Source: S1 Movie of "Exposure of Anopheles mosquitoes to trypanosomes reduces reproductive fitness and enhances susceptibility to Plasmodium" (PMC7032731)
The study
The authors feed female Anopheles coluzzii, a malaria mosquito, on blood containing Trypanosoma brucei brucei, a parasite normally carried by tsetse flies. They ask what becomes of the parasites in the mosquito midgut and whether the exposure affects gut bacteria, reproduction and Plasmodium infection.

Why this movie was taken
It is part of the basic description of the parasites after ingestion. Midguts were dissected in PBS 48 h after the trypanosome meal and viewed under a microscope at 100x magnification. The image looks like transmitted light with no fluorescent signal used; the trypanosome strain in the study carries a red fluorescent reporter (TdTomato), but the caption does not mention it for this movie. Single panel, with no labels, clock or scale bar; frame interval and duration are not stated. The first and last frames show different views, so the field or the sample may shift.

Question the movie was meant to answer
Two days after the meal, can trypanosomes be seen in or around the dissected midgut, and if so, what are their shape and behaviour?

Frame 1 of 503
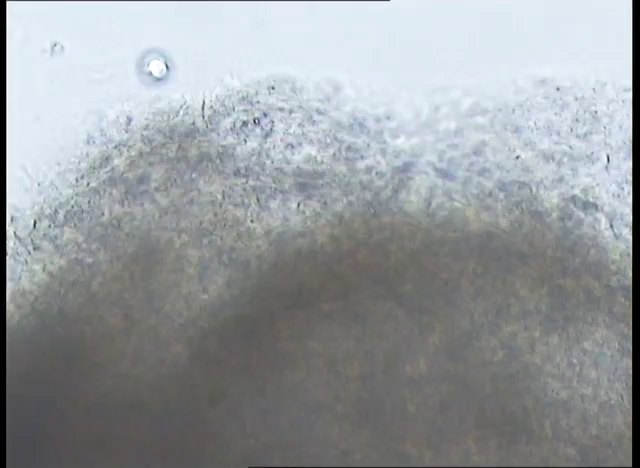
The system is the midgut of a female *Anopheles*, two days after she drank blood containing trypanosomes. In mosquitoes generally, a single-layered gut epithelium secretes proteases onto the blood bolus and builds a chitin-containing peritrophic matrix around it, while gut bacteria multiply on the meal. By 48 h digestion is usually well advanced. *T. brucei* is a slender, flagellated cell that swims by beating a flagellum attached along its body. In the tsetse gut, bloodstream forms become procyclic forms, but a mosquito is not their normal vector, so the movie asks whether recognisable, active parasites remain.

Here the gut still holds a dense mass that blocks the light, probably partly digested blood rich in haem products, although tissue thickness adds to the opacity. Its margin thins into a pale, granular fringe facing the clear PBS; whether this is intact wall or material spilling through a tear is unclear. Along the fringe lie fine, dark, slightly bent threads, some projecting toward the buffer. Their slenderness makes them good candidates for trypanosomes, but tracheoles, muscle fibres or bacterial chains could look similar. Whether they are alive cannot be judged from one still; self-driven bending, independent of tissue drift, would be the test.

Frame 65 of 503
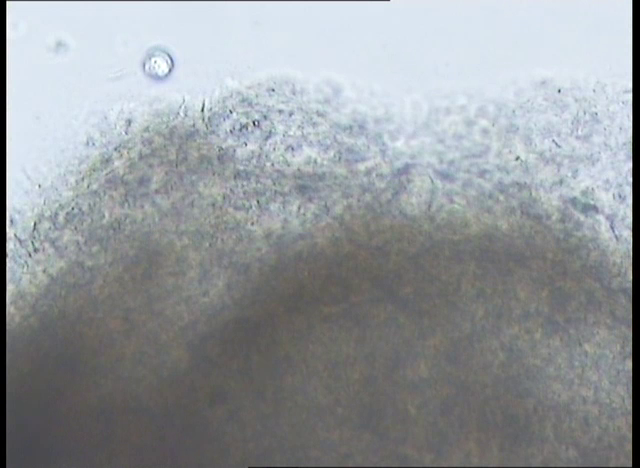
Several threads in the gut fringe now behave like living trypanosomes. One at the margin stays at the same spot, but its free part swings between leaning and nearly upright about every 15 frames, while the thread beside it stays almost still. Tissue drift or a shift in focus should affect both neighbours alike, so this favours self-driven bending and makes a tracheole or muscle fibre less likely. Farther along the fringe, another cell curls and uncurls in place every few frames, and a straight rod beside it unfolds once into a long wave before becoming a rod again. The probable motor is dynein sliding the microtubules of the flagellar axoneme; in *T. brucei* the flagellum is attached along the body, so its beat bends the whole cell. None of these cells travels, perhaps because each is caught in gut material. The slow swing need not be the flagellar beat itself, which may be too fast for the frame rate.

A fainter thread in the nearby PBS passes from arc to S to nearly straight and is probably a parasite outside the tissue, although it lies out of focus. The gut mass holds its outline, with no visible peristalsis. Some parasites therefore very probably remain motile at 48 h, but their life-cycle stage cannot be told here.

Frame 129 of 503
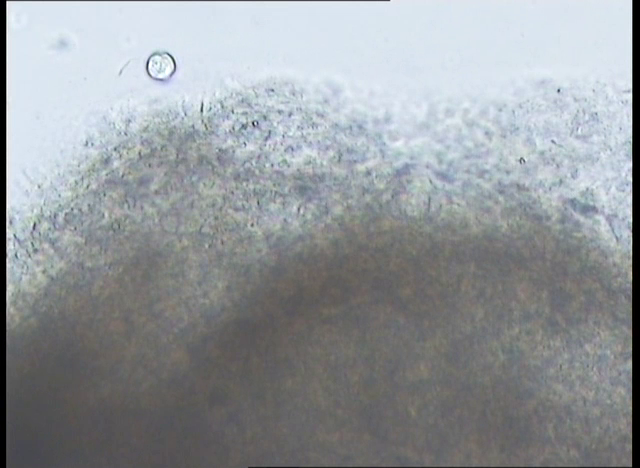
The slender cell in the PBS now looks convincingly like a living trypanosome outside the gut. It goes from nearly straight to a wave, folds into a tight hairpin, reopens through a hooked rod and ends as a clear, gently curved thread. A focus shift sharpens it and the round body beside it, but focus alone would not produce a fold and its reopening. Despite this motion it makes almost no headway. In culture medium, *T. brucei* often tumbles because bending waves start from both ends of the cell, in a ratio that depends on fluid viscosity and obstacles (PMC5570225); that may apply here, or the cell may be weakened or lightly stuck.

On the fringe, the tethered thread keeps flexing while its upright neighbour barely moves, so motility probably differs between cells, through attachment or vitality. Farther along, the curling cell keeps flicking between a hook and a short line, and the rod beside it unfolds again into a long wave, after a long interval as a stiff rod, so these are active cells held in the material. The gut mass itself shows no contraction. Whether these cells left through the wall or spilled out during dissection remains unresolved.

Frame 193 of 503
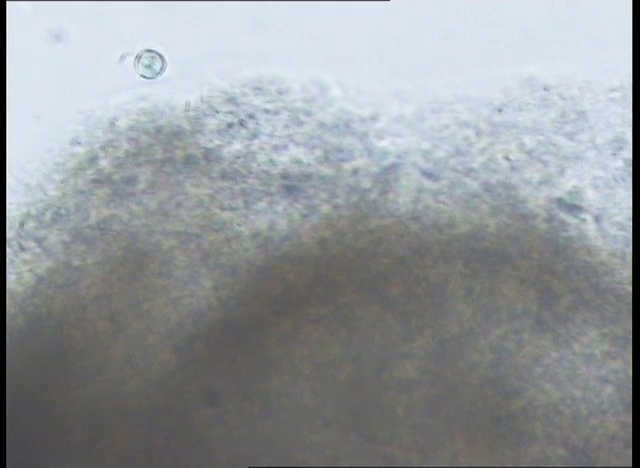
The parasite in the PBS keeps beating, and its bends now follow a sequence that passive drift would hardly produce. The body goes from a gentle arc to an S, folds into a short hook, re-forms a wave, then appears short and thick. That last shape probably means the cell has tilted out of the focal plane or coiled, not shrunk. In *T. brucei* generally, the attached flagellum sends bends along the body while the cell rotates, which fits these changes. It ends up only slightly nearer the round body, so most of this effort still yields little travel.

On the gut fringe, a change of depth brings other parasites into view. Beside the nearly still upright thread, another thread changes angle and curvature every frame or two while staying in place. Where the tethered cell stood, a thread bends through an upright S and then lies as a long slant, and the curling cell farther along still flexes. Motors thus keep working in several held cells. The round body keeps its outline; its granules look different, but focus could explain that, and whether it is a detached host cell is unclear. The final shift and blur affect the gut and round body together, indicating sample movement, not peristalsis.

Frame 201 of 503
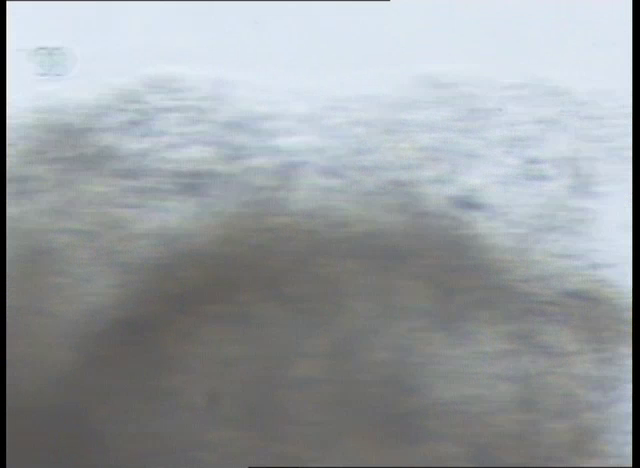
The gut and its parasites show no biological change that can be read here; the whole preparation is being carried sideways, most likely because the observer is moving to another stretch of the gut. The round body in the PBS and the dark gut mass travel the same distance in the same direction, slowly at first and then faster. A peristaltic wave would deform the gut wall, and a current in the buffer would carry the free body past the tissue, so neither fits. This supports the earlier reading of sample movement.

The free parasite stays beside the round body while it can still be seen, but a shared shift cannot show whether the two are attached. Motion blur then hides the fine threads, so their disappearance says nothing about parasites stopping or dying. More of the gut's far flank, sloping into clear PBS, is coming into view, where flagellar beating can be looked for again once the image settles.

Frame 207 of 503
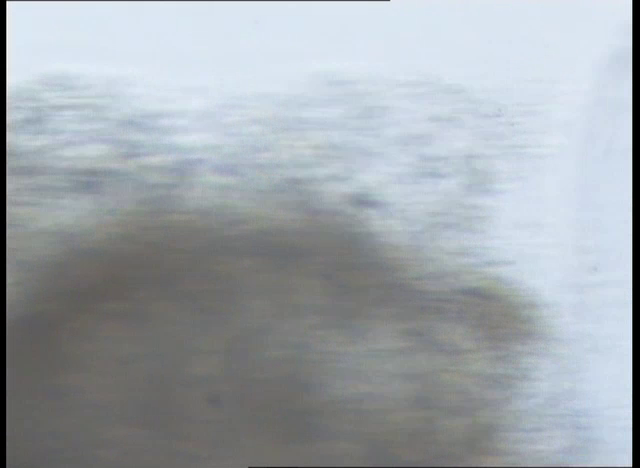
The gut shows no activity of its own; the preparation is still being carried sideways, easing briefly and then speeding up again. The dark mass, its granular fringe and the dark clumps within it keep their spacing, so neither the gut wall nor the spilled-looking material is visibly contracting or flowing. The round body leaves the view with this shared shift, which says nothing about the fate of the parasite beside it.

The move exposes the end of this stretch of gut: the opaque contents narrow to a blunt, brownish shoulder, probably still holding haem-rich blood residue, with loose granular material along its flank and then clear PBS. Beyond the gap, a faint band enters, which could be a thin membrane, an out-of-focus tissue edge or a fluid boundary. Fine dark streaks sharpen at the shoulder while the motion eases, but none can be followed through a bend, so trypanosomes here are neither shown nor excluded.

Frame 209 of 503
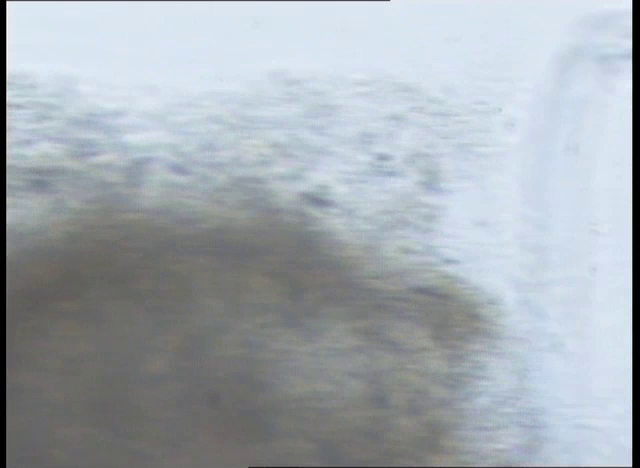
The gut is still being carried passively, with no visible contraction: its blunt shoulder, the dark clump in the granular fringe and the pale band beyond the gap shift together by about the same amount. A few tiny specks, including one over the dark mass, stay fixed as the tissue passes, so they are probably dirt in the optics and should not be counted as gut contents or parasites, as my last note could imply.

The pale band now shows a smooth, rounded corner and faint lines running along it, and it holds none of the dark residue that fills the gut. It could be a thin, empty membrane or tissue fold lying out of focus, but the edge of a fluid film or bubble would look similar. As the blur eases, the fringe resolves into many small grains and short flecks, perhaps digested blood and cell debris. None bends on its own, so trypanosome activity here remains untested.

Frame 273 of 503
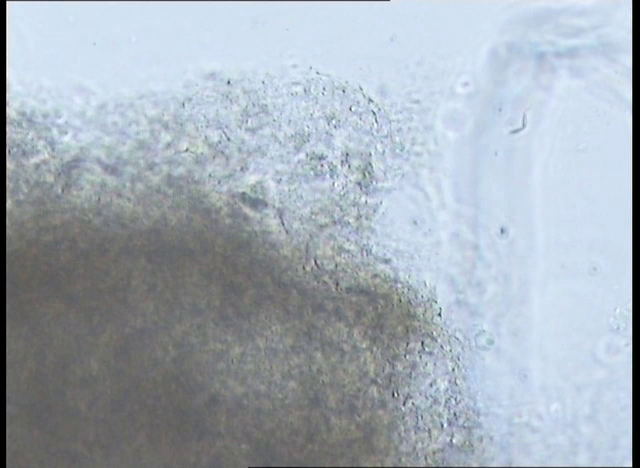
Two more parasites are beating outside the gut, over the pale band beyond its blunt end, so motile trypanosomes at 48 h are not confined to the first stretch. One slender cell goes from hooked to a curved rod, to a faint pale arc, and ends bent again. Focus explains its fading but hardly these reversals while the band beside it keeps its outline. The other looks like a small dark body but is a tightly coiling cell: almost every frame it takes a new shape, among them a hairpin, V, hook, loop and S, while it creeps toward the gut by about a body length. Debris would not fold and reopen. Its shape is lost from one frame to the next, so its beat is probably faster than the frame rate; trypanosomes in the tsetse gut can beat at about 25 Hz (PMC5570225). The first cell barely travels, again suggesting tumbling or light adhesion.

In the granular fringe, the curling cell and the rod seen before the move are still flexing at the same points in the material, which suggests they are held there. The gut does not contract. The band's folded top and roughly parallel edges suit a tube or a folded membrane, although its identity remains uncertain.

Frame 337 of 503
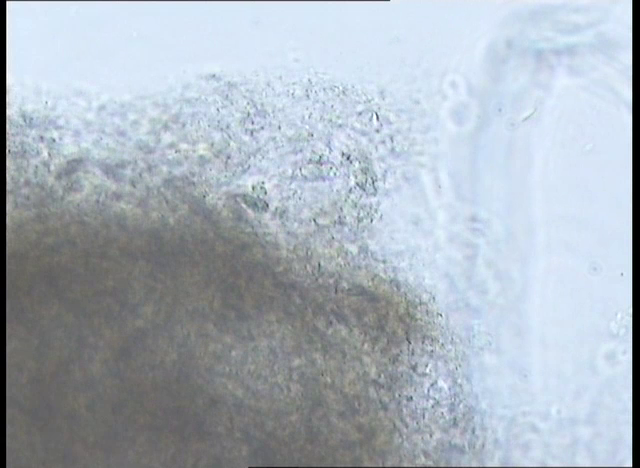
The parasite over the pale band is still driving its axoneme: its bent body straightens into an oblique rod and then a shallow S while the surrounding tissue stays in similar focus. It shifts by about half a body length toward the band's folded top, so it is not fixed. The focus then moves to another depth, and its pale, blurred outline goes on changing, so fading does not mean it stopped beating.

The small coiling cell blurs and then sharpens at that other depth, so it lies above or below the first parasite. It keeps folding into loops, U-shapes and hooks and straightening into a short rod, while it creeps farther toward the gut by another body length or so. The two cells move in different directions and the tissue stays put, so a single shared current does not explain their travel; weak swimming is more likely.

At the new depth, the granular lobe contains more distinct slender threads, consistent with trypanosomes lodged in the gut material. One near the lobe's centre alternates between a hook and a short straight line in place, while a long curved thread and a short one near the opaque contents stay almost fixed. Lodged cells therefore seem to differ in activity, and some threads may not be living parasites. The gut itself does not contract.

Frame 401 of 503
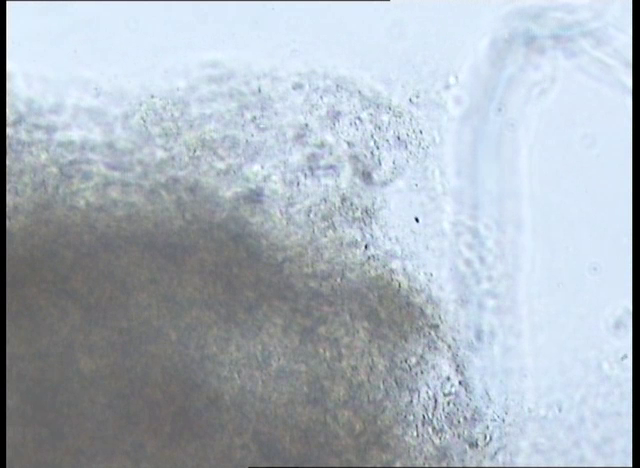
The parasite over the pale band is still beating. As focus returns to its depth, it shows as a dark, slender, gently curved body, nearly upright; it then leans and forms a more hooked arc while the band beside it keeps its shape. That supports the earlier reading that its fading came from focus, not arrest. It also creeps more than half a body length farther toward the band's folded top, in the same direction as before, so it gains slow headway and is not simply stuck. Its later faint arc again reflects a change of depth.

In the fringe, the curling cell and the rod-like cell still flex at the same points, one arching and folding, the other straightening and breaking into bends, so these parasites keep beating without escaping the loosened material. As the focal plane shifts, many other fine threads and flecks appear. Just above the blunt end, one dark thread closes into a loop, opens into a hook and shortens again, which marks another active cell; a thread beside the opaque contents keeps nearly the same angle, and bacteria or debris could account for some.

A compact dark body in the gap comes into focus without travelling or bending, which favours a granule over a swimming parasite. The gut shows no contraction.

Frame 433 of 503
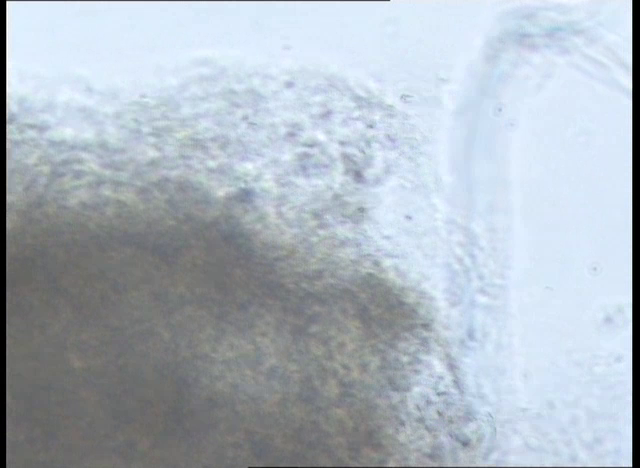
At least one parasite lodged in the granular lobe is beating strongly, although the rest of the gut gives little new evidence of activity. As it comes into view, this slender cell arches into a wide loop, straightens to an oblique line, folds into a tight ring and reopens, all at one spot. The threads around it keep their positions and angles while they darken or fade with focus, so the change is its own. The gut material probably holds it in place while its axoneme keeps working. Just above the blunt end, the looping cell seen earlier now appears as a short dark body that still changes outline in place, less strongly. A short thread at the lobe's outer edge alters its hook-like outline, but I cannot follow it through a beat. The parasite near the top of the pale band is only a defocused blur, which is not evidence that it stopped.

The compact body in the gap fades without bending, then shifts by the same amount as the lobe. That supports a granule resting or stuck in the preparation, rather than a swimming cell or dirt in the optics. The final sideways shift carries gut, lobe and band the same way, with no contraction, and its blur hides the finest threads.

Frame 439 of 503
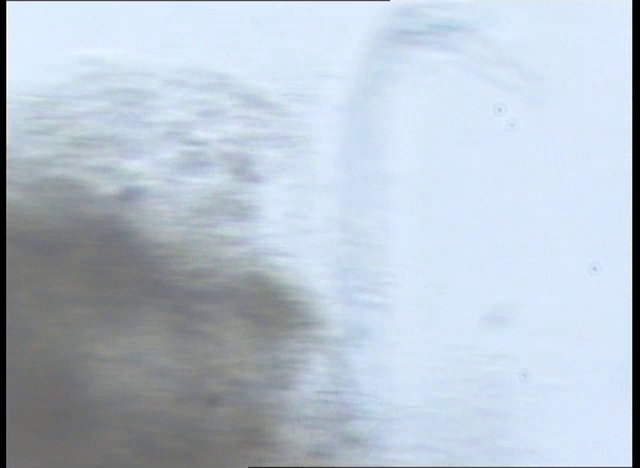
The gut and parasites show no biological change of their own, because the preparation is being carried sideways again, gradually faster. The gut's blunt end, the granular lobe with its dark clump and the pale band all travel about the same distance and keep their spacing. A contraction would bring some of these closer together, so the gut wall is not visibly active. The band keeps its folded top and parallel edges as it moves, which fits a tube or folded membrane lying in the preparation but does not identify it.

A faint cluster in the PBS beyond the band moves by the same amount, so it is probably debris resting or stuck in the preparation, with no sign of swimming. The dark spot over the gut contents and the small ringed specks in the buffer stay put while the tissue passes, which marks them as dirt in the optics. Motion blur hides the fine threads, so trypanosome beating cannot be judged here.

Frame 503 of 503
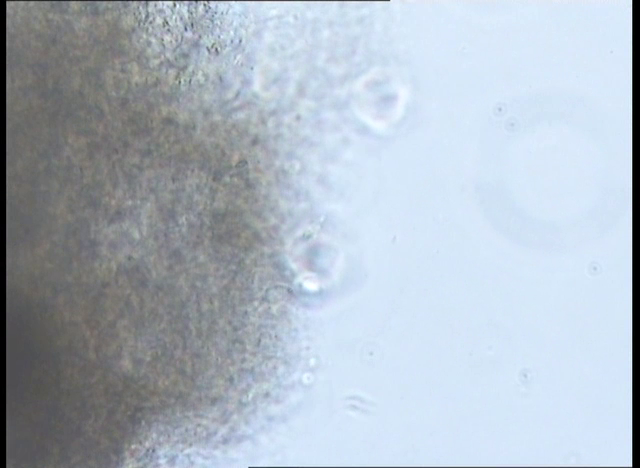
Two trypanosomes lodged in the loosened gut material are still moving once the sideways move ends. The strongly beating cell in the lobe and the short dark one above the blunt end lie at the same points relative to the tissue as before the move, and both keep changing outline while the threads around them hold still. This persistence suggests live cells trapped in the material. The hooked thread at the lobe's edge keeps nearly the same form, so it adds no evidence of beating. The pale band now shows parallel walls, internal lines and a sharp bend into a second limb, so it is best read as a kinked tube, perhaps emptied gut or another tubular organ.

The preparation is then moved along the gut, exposing another flank packed with opaque contents. Two rounded bodies bulge there, perhaps swollen epithelial cells or vesicles. Thin curved threads appear beside the lower body and over the contents as focus changes, but none can be followed through a beat. The gut shows no contraction. The case for living parasites at 48 h therefore rests on the cells followed through repeated bends earlier, and these last frames extend it little; how parasites left the gut stays unresolved.

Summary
A mosquito midgut digests blood with secreted proteases. Trypanosomes taken in with that blood must withstand digestion, and they swim by bending a flagellum attached along the body. The interval between frames is unknown, so times are frame numbers. At frame 1, 48 h after the meal, the gut still held opaque contents, probably haem-rich blood residue, with a loosened granular fringe carrying fine threads.

From frames 1 to 193, several threads held in the fringe flexed repeatedly, one at the margin about every 15 frames, while an upright neighbour barely moved. A slender cell in the PBS passed through arcs, a hairpin, S-shapes and hooks with little travel. The preparation was then moved (about frames 190–215). Two of the fringe cells could be found again at the same points in the material, still beating up to about frame 375. Over a pale, kinked tube, one slender cell bent while creeping about a body length, and a small coiling cell changed shape almost every frame while creeping toward the gut. From about 380, two more lodged cells beat near the lobe and blunt end and were still active after the second move (frames 450–463). The last flank showed two rounded bodies and thin threads without a traceable beat. The gut itself never visibly contracted.

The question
Largely answered for presence, shape and motion. Slender, actively bending cells, very probably living trypanosomes, are present in the loosened gut material and in the surrounding PBS at 48 h. The best evidence lies in frames 1–193 (held and free cells), 215–385 (two cells over the pale tube) and 402–428 (a looping cell in the lobe). They are thin and flexible, changing between nearly straight, curved, S-shaped, hooked and looped, and they beat vigorously but make little headway.

Identity rests on shape and motion, since no reporter signal is seen. The movie cannot give life-cycle stage, total numbers, the proportion alive, beat frequency, or whether they multiply. It also cannot show whether parasites crossed the gut wall or spilled out during dissection.

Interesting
First, beating was decoupled from travel. Held cells kept bending at one spot for up to hundreds of frames, and even free cells moved only a body length or two. This could mean trapping in gut material, tumbling, or declining vigour. Tumbling *T. brucei* in blood stay within about a body length (PMC4752354), so poor progress alone is not a sign of damage. I am confident of the poor progress, not the cause. High-speed tracking in PBS, medium and gut extract, with viability staining, would separate these.

Second, many fine threads lie in the loosened fringe and lobe, and at least a handful of them beat on their own while others stay still. Parasites may be concentrated there, perhaps near the peritrophic matrix, but bacteria or debris could account for the still threads, and dissection may have spread them. I am fairly confident that some lodged threads are live parasites, not of the concentration. Imaging the TdTomato reporter with DNA and chitin stains in intact, sectioned guts would test it.

Third, rounded bodies occur beside the gut: one free in the PBS (frames 1–193) and two bulging from a flank (frame 503). They could be shed or swollen epithelial cells, suggesting gut damage, or dissection vesicles or droplets. My confidence is low. Nuclear, membrane and cell-death staining, compared with guts fed parasite-free blood, would distinguish these.

